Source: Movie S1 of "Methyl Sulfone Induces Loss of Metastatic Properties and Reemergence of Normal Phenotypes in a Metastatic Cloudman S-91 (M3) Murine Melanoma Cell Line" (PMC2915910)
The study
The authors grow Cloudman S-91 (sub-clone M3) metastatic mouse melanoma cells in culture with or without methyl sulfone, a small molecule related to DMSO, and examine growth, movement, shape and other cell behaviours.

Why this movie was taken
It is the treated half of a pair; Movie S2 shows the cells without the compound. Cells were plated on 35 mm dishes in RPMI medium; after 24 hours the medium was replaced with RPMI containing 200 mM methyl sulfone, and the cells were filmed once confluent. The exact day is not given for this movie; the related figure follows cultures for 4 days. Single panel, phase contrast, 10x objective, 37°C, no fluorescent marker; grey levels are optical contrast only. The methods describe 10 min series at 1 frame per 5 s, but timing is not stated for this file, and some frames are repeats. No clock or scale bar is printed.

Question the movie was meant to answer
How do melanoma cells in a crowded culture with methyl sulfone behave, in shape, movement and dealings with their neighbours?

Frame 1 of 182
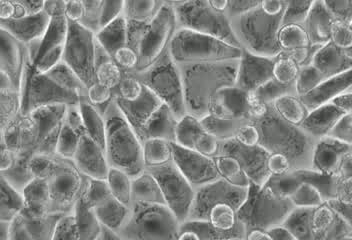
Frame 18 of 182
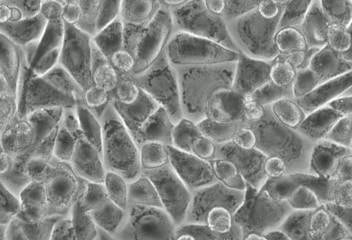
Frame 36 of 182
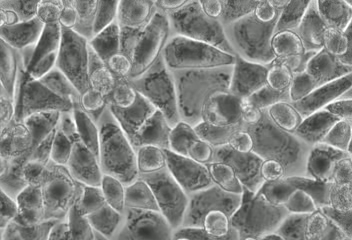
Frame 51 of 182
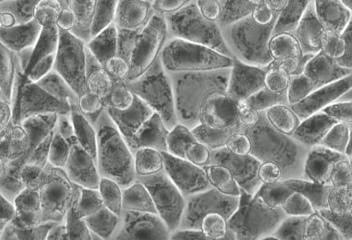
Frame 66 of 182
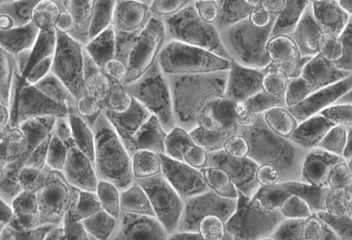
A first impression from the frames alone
A rounded cell slowly raises a thin-edged dome while its dark mass condenses from a wedge to a near-circle. Frames show a bright crescent replaced by arcs that move out over the flat neighbour, while the dark mass becomes rounder and more compact. The trend continues through the contrast drops near frames 120 and 174, when most granule patterns step back, so refocusing alone does not explain it. Inference: a slowly inflating bleb or vacuole pushes the dense body aside, or the body shrinks inside a fixed membrane. Blebs usually expand and retract within about a minute or two (established knowledge). A one-way rise with no retraction would be unusual for ordinary blebbing, but the time scale is not stated. Alternative: the cell is lifting off the sheet, and the outer arcs are its diffraction fringes.

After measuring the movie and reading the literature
Rounded melanoma cell slowly bulges on one side
In a crowded dish of drug-treated melanoma cells, the edge of 1 of 12 measured rounded cells slowly moved outward on one side and had not come back when the film ended, while its dark core became rounder at one brightness cut-off; it looks like a known kind of slow bleb, though a tilting cell is not excluded.

The tests that would settle this cannot be run here: a focus series on a still cell, membrane, DNA and death labels, and an osmotic control. What follows concerns 1 of 12 measured rounded cells.

That cell lies on the flat sheet of methyl-sulfone-treated melanoma cells. After correcting a drift of about 24 px in each axis, I followed its edge through about 61 distinct images. The upper-left rim moves from 18.8 to about 22.3 px, about 2.8 um, slows, and stays out until the film ends. Four adjacent sectors move out by at least 1.5 px. The other 11 rounded cells reach at most three, so the cell stands out, but not by much.

Focus alone is not enough. At the frame-120 refocus the moving sectors step by 0 to +0.5 px and none goes back. But several results count against a simple dome. Straight up there is no clear net rise. Only 11 of 24 sectors could be followed. A whole-profile test found no outward shift. The outer fringes move less and are probably optical.

The dark mass gets rounder at two thresholds before the refocus, but at the strictest one the rounding reverses after frame 86. Its area is flat until frame 118 and falls across the refocus, so condensation is not established. Its centre moves about a pixel, so it is not seen to be pushed aside.

A slow one-sided bleb is the best reading, at about 50%. A tilting or lifting cell is the main rival: left lines move in while upper-left lines move out, and two outlines part late on. Membrane, cause and viability are untested. The authors state that rounded cells were not dead.

The control movie does not isolate the drug. One of three rounded cells there also has outward-moving rim lines, though it is reshaping and cut by the frame edge, so it is not a clean repeat.

Fig 1Aii pictures this cell once, in its early form. I found no description of its change. The nearest paper opened, PMC4395349, already reports slow and large stationary blebs with DMSO and glycerol. What remains new is one example on one cell in a methyl-sulfone culture, of low interest.

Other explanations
1. The cell tilts, rolls or lifts, bringing a hidden part into view: about 27%. For: left lines move in by 0.5 to 2.5 px while upper-left lines move out; two outlines part late on. Against: the dark-mass centroid moves only about 1 px. Not excluded.

2. Internal vacuole, or two overlapping rounded bodies separating: about 12%. For: a round outline with a second arc behind it in late frames. Against: no second large dense body is resolved.

3. Focus or diffraction alone: about 10%. For: several concentric fringes, sharpness rising to frame 118, dark-mass area drop at the refocus, no net rise straight up. Against: the rim does not step back at frame 120 and the change is one-sided. The sharpness match is coarse because codec refreshes affect it. Focus probably explains part of the apparent condensation.

4. Registration or codec artefact: about 1%. Drift is smooth and flat neighbours correlate at about 0.82-0.92 from early to late.

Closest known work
Nearest, opened at passages: PMC4395349. HeLa cells given DMSO or glycerol. Same: small-solute setting; blebs inflating over about 1 min (DMSO) or about 10 min (glycerol); large stationary blebs above 40% DMSO. Differs: acute exposure, far higher concentrations, another cell line, no methyl sulfone, no long-treated confluent sheet. Left as new: only that one such slow bulge is seen on one rounded melanoma cell in a methyl-sulfone culture.

PMC11393741 (opened at passages): oncosis review; swelling and blebs are standard. No matching movie, and death is not shown here.

PMC10657445 (opened, one passage returned): cell swelling in regulated necrosis; related mechanism only.

Abstracts only: PMC4632591, PMC5709380 and PMC12699424 (bleb expansion and retraction), PMC13364714 (stable leader blebs in confined melanoma cells), PMC4480731 (enlarging nuclear bubble after UV and cold).

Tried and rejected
Whole-profile radial correlation: no coherent outward shift on this cell. It is reported as a result against the reading; the internal pattern reorganises, so the method may be unsuited, but it also did not recover the visible change. First all-angle tracker returned nothing and was rerun. Sharpness as an exact focus match: rejected, codec refreshes confound it. Condensation from dark-mass area: rejected, the fall coincides with the refocus and the threshold-85 area rises first. Steady rounding at every threshold: rejected, threshold 85 reverses after frame 86. The earlier statement that no control cell shows outward rim movement: withdrawn after a check. Growth of the top-left capped cell: not measurable, it is partly out of view early.

